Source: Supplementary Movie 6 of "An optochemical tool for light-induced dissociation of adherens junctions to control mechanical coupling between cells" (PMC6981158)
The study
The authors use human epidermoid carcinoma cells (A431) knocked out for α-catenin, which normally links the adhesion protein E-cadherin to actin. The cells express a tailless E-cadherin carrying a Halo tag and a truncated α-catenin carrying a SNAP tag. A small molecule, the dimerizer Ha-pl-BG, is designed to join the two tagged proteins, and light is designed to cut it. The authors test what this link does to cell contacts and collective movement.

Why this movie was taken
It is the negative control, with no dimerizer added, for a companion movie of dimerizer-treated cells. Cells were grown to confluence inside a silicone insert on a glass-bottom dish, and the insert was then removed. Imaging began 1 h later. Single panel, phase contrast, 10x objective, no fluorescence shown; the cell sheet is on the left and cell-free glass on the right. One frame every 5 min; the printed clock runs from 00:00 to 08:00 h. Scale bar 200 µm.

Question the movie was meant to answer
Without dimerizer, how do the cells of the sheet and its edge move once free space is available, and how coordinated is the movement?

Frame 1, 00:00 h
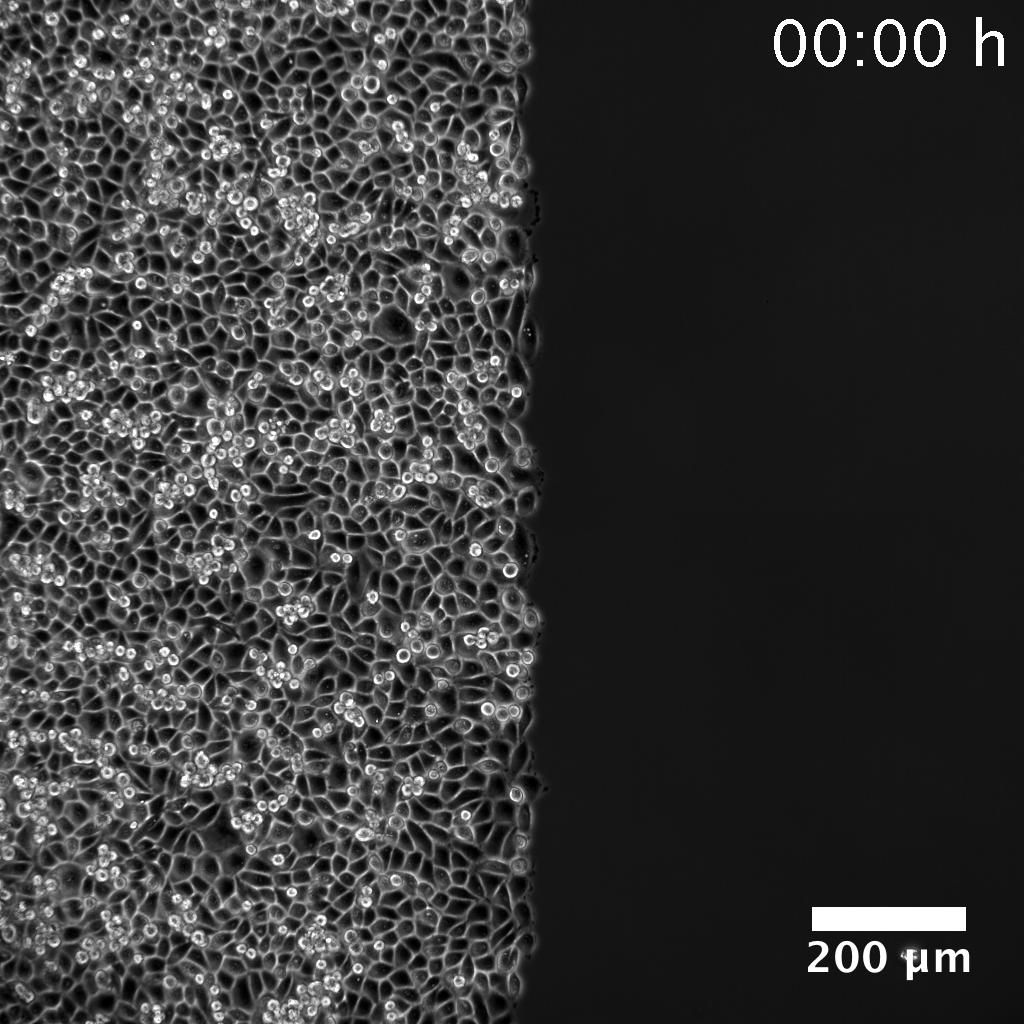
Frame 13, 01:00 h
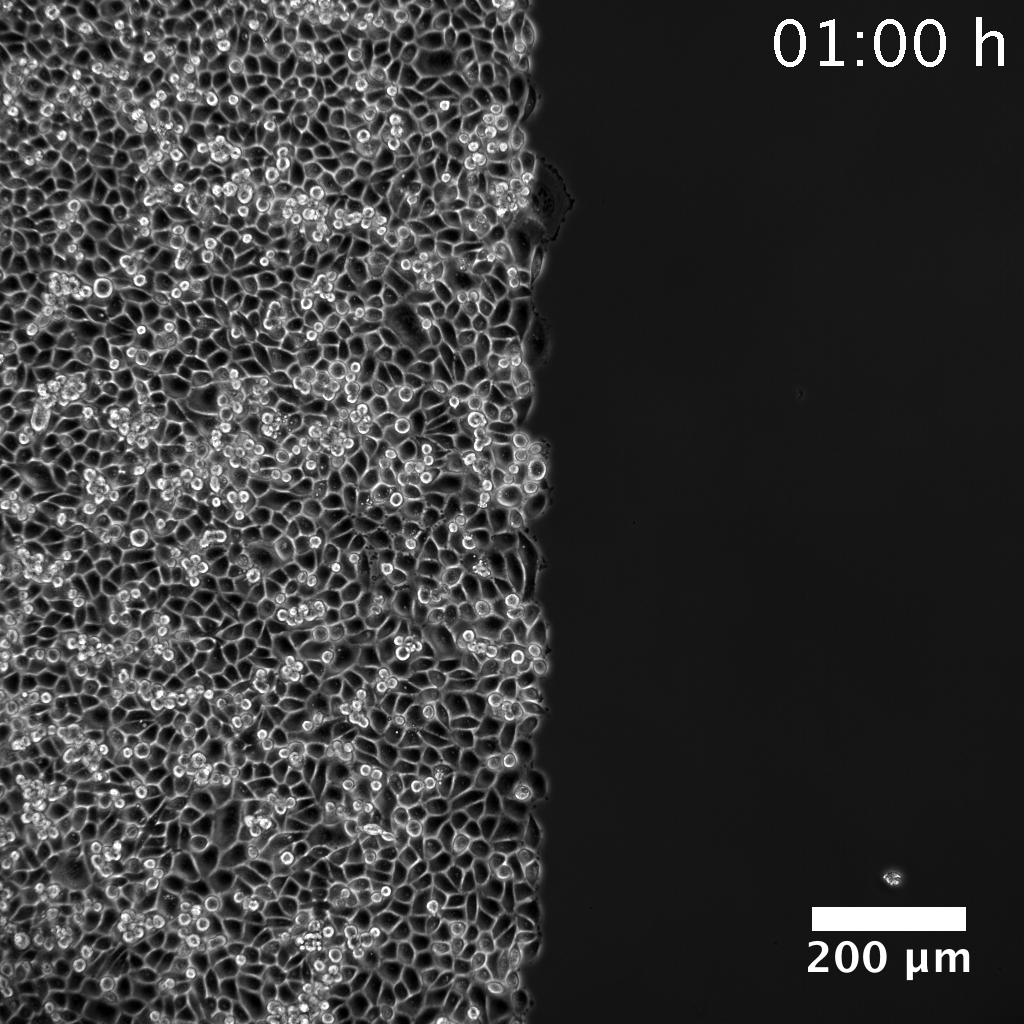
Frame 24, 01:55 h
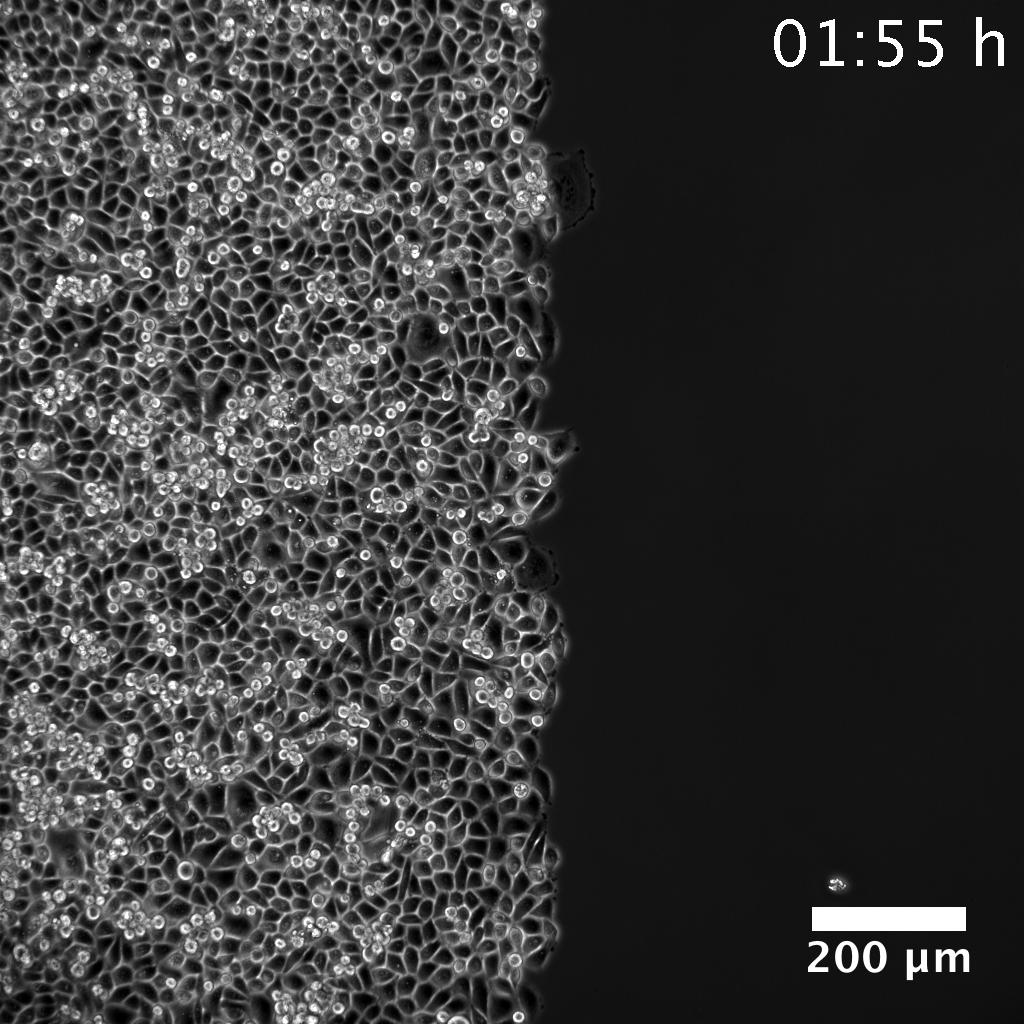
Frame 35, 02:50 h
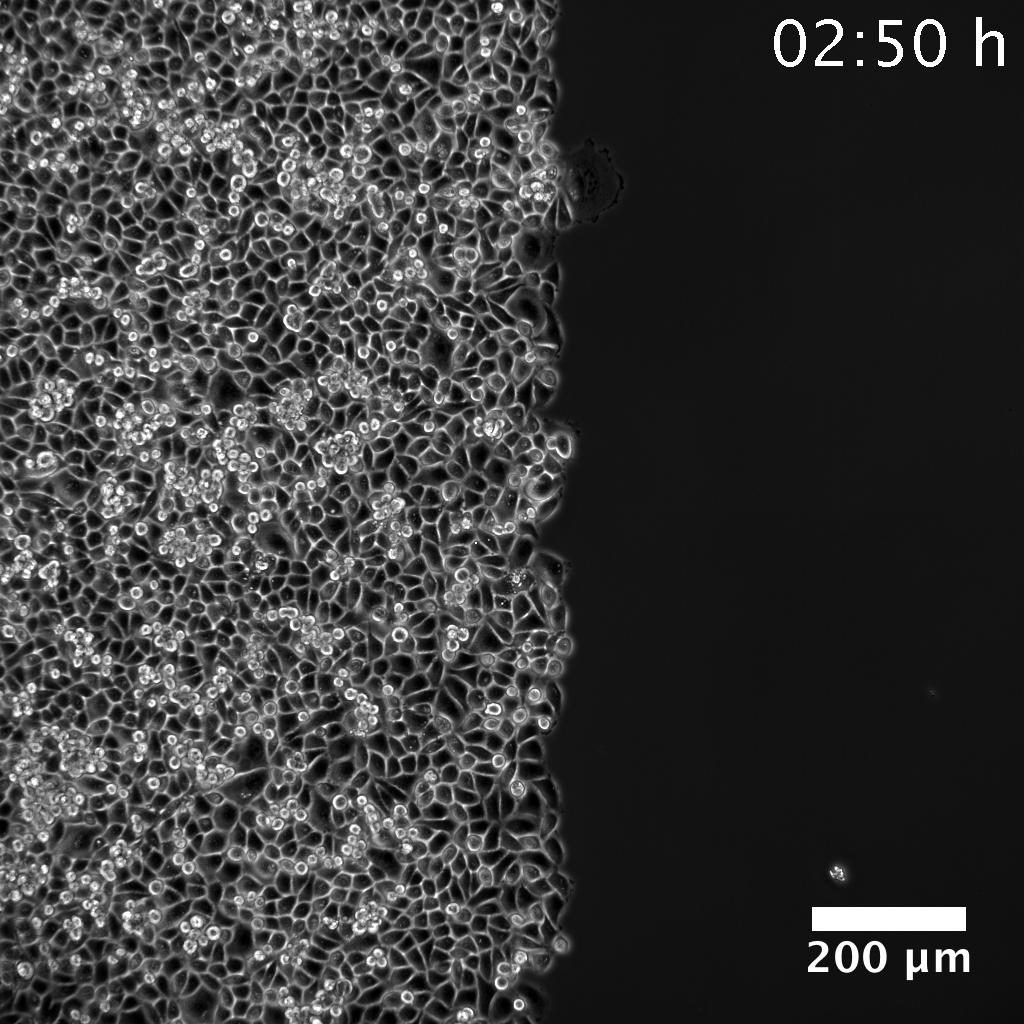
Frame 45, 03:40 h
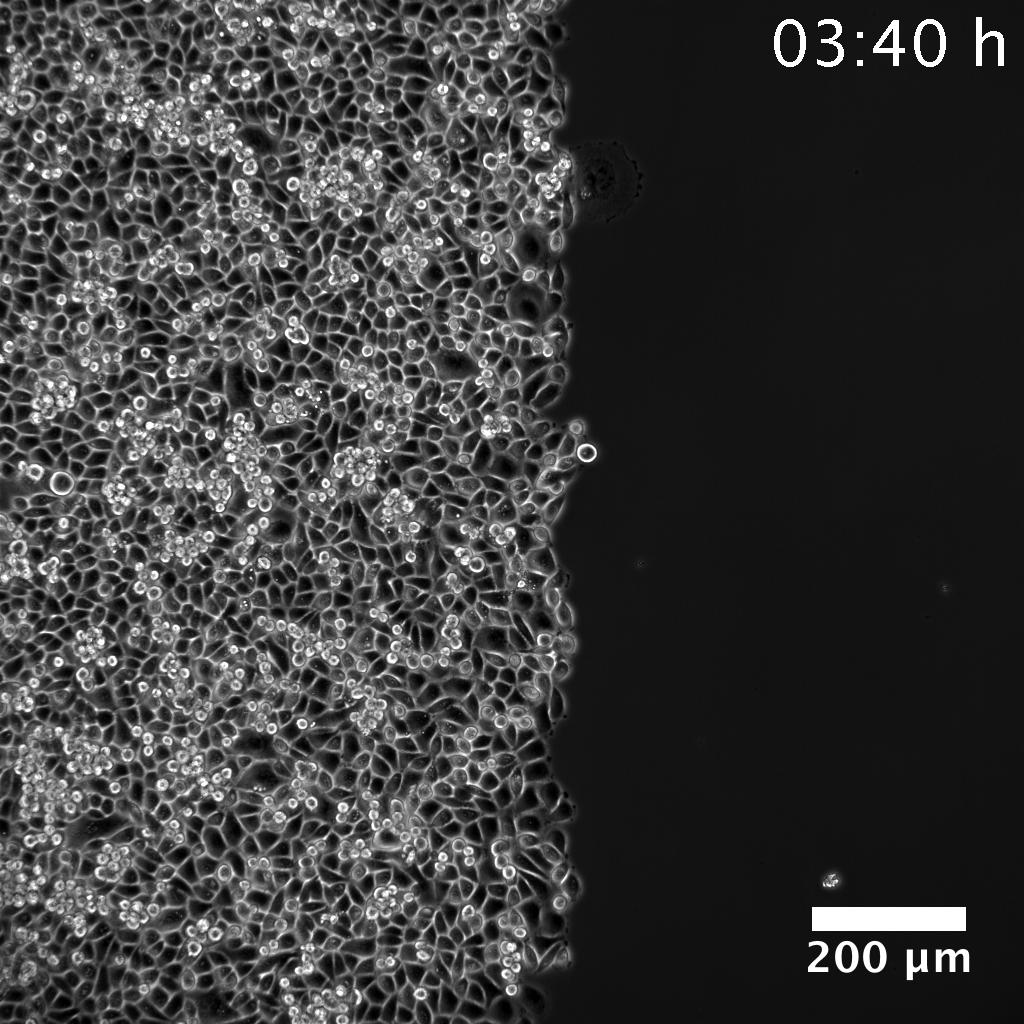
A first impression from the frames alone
Forward movement spreads backward through the layer although the cadherin-actin link is missing. In the first hour, drift was about 10 µm near the border and about 1 µm beyond 250 µm. By 02:50 it included cells to about 400 µm, and by 07:10 the average was similar at all depths. In other epithelia such inward spread of motion is often attributed to stress passed through junctions. Here it occurs with little correlation between neighbours, so a front of relaxing crowding could recruit cells without pulling them. Residual adhesion or desmosomes remain an alternative. The mechanism is inference.

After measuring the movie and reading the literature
Cell sheet mobilises from edge inward without cadherin-actin link
In one film of a skin-cancer cell sheet whose adhesion protein is not linked to actin, forward movement began at the free edge and reached cells about half a millimetre back within roughly three hours, but nothing measured shows that a release of crowding causes it.

Limits first: there is one untreated free-edge movie, no force measurement in it, and no long untreated control without an edge. The test of the proposed mechanism that could be run, cell density by depth, came out against it.

What is seen is clear. In the first filmed hour cells within 120 µm of the border advance at 10-11 µm/h, while those deeper than 240 µm hardly move (1.9±1.2 falling to 0). An hour later the zone 240-300 µm back moves at 8.6 µm/h; by the third hour cells 360-420 µm back move at 7.4; in the last hour the drift is 8-11 µm/h to a depth of 500 µm. The first reader's numbers hold. Masking bright overlying cells changes nothing, and uniform stage drift cannot create a depth-dependent start, although it could add to late deep values.

The spread also occurs in one of two dimerizer-treated movies: yes in Movie 5, hardly in two hours of Movie 7. A confluent untreated field without an edge shows no forward drift, but for only 55 min. So the spread is not peculiar to unlinked cells; the point is that it survives without the link. It looked faster there, but the treated sheet was denser, one movie against one.

The mechanism is untested. Neighbour coordination is weaker than in Movie 5 (0.19 against 0.39 at 42 µm along the edge), yet the paper's own correlation length of 165 µm is not short. In four of eight hours cells about 200 µm back read faster than border cells, but the edge outline moved about as fast as they did, so this does not prove pushing. The paper's stress maps without dimerizer show low tension falling to about zero, with a weakly tensile border band. Interior cell counts stayed constant for 8 h and rose at 105-240 µm: no visible relaxation, though a few per cent could be hidden by division or insertion. Desmosomes are disfavoured by the paper's statement that they form only with adherens junctions. Residual cadherin pulling stays open.

The source paper plots correlation length, traction and tension, not onset by depth or density. Backward waves from a free edge are known in tumour cells, weaker in tightly adherent MDCK; another model has leaders pulling followers. This is a new case of a known kind. A decisive test needs matched densities, an 8 h no-edge control, nuclear labels and stress maps.

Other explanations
1. Residual adhesive pulling (about 25-30%). For: border-band tension is positive; the tailless cadherin can still bind between cells; an abstract reports beta-catenin-vinculin force transmission without alpha-catenin, which would need endogenous tailed cadherin (inference); the outline keeps pace with or ahead of the rear in some hours. Against: tension falls to about zero by 3 h.
2. Desmosomes (about 5%). Against: the paper states only the presence of adherens junctions allows desmosomes to form. Not tested in this movie.
3. Growth and insertion of overlying cells (about 15% as main driver). For: interior density is kept while cells flow out. Against: does not alone predict a depth-ordered start.
4. Stage drift or overlying cells (under 5% as the whole effect). Against: depth-ordered onset, unchanged without mask. In Movie 5 a fixed ring moved at most 1 px in 8 h, but it may lie in the optics.
5. Diffusible or signalling wave, for example EGFR/ERK (about 10%; untested).
6. General loosening with time, not caused by the edge (about 10%). For: velocity s.d. at 300-640 µm rises from 9.6 to 13.9 µm/h. Against: Movie 2 shows no drift, but its 55 min match only the first hour, when deep cells here were also still; and loosening alone gives no forward direction.
These overlap with the broad explanation and need not sum to 100%.

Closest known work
Nearest opened: PMC4109844 (Zaritsky 2014; passages): a wave of coordination runs backward from a wound edge in tumour and normal cells; with HGF/SF also acceleration, stretching and a delayed directionality wave; weaker in MDCK, which the authors attribute to tighter adhesion. Left as new: the same kind of inward spread when the cadherin-actin link is specifically missing, in one movie.
PMC5990758 (Tlili 2018; opened, passages): backward velocity waves in MDCK dependent on density; model of leaders pulling followers through junctions. Differs: junctions intact.
PMC7235313 (not opened; abstract start): motility begins as a polarisation wave from the edge.
PMC11226457 (not opened; abstract): junction force transmission without alpha-catenin.
PMC3483134 (Ng 2012; could not be opened; seen as a reference): cadherin-dependent MCF10A migration; may be a closer precedent, untested.

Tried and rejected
Density relaxation: looked for, not found. 'Rear outruns border' as proof of pushing: narrowed, because the edge outline moved about as fast as the rear. Stage drift from marks on the glass: only compression blocks and floating debris in the main movie, so untestable. 15 min lag: weaker matching (median 0.52 vs 0.79) and scattered vectors, so 5 min used. Movie 7 speck: poor match, ignored. Overlying cells as cause: mask on or off gives the same profile. Movie 8: velocity overlay, not measured. Checks gave incomplete or no output and were rerun in parts.

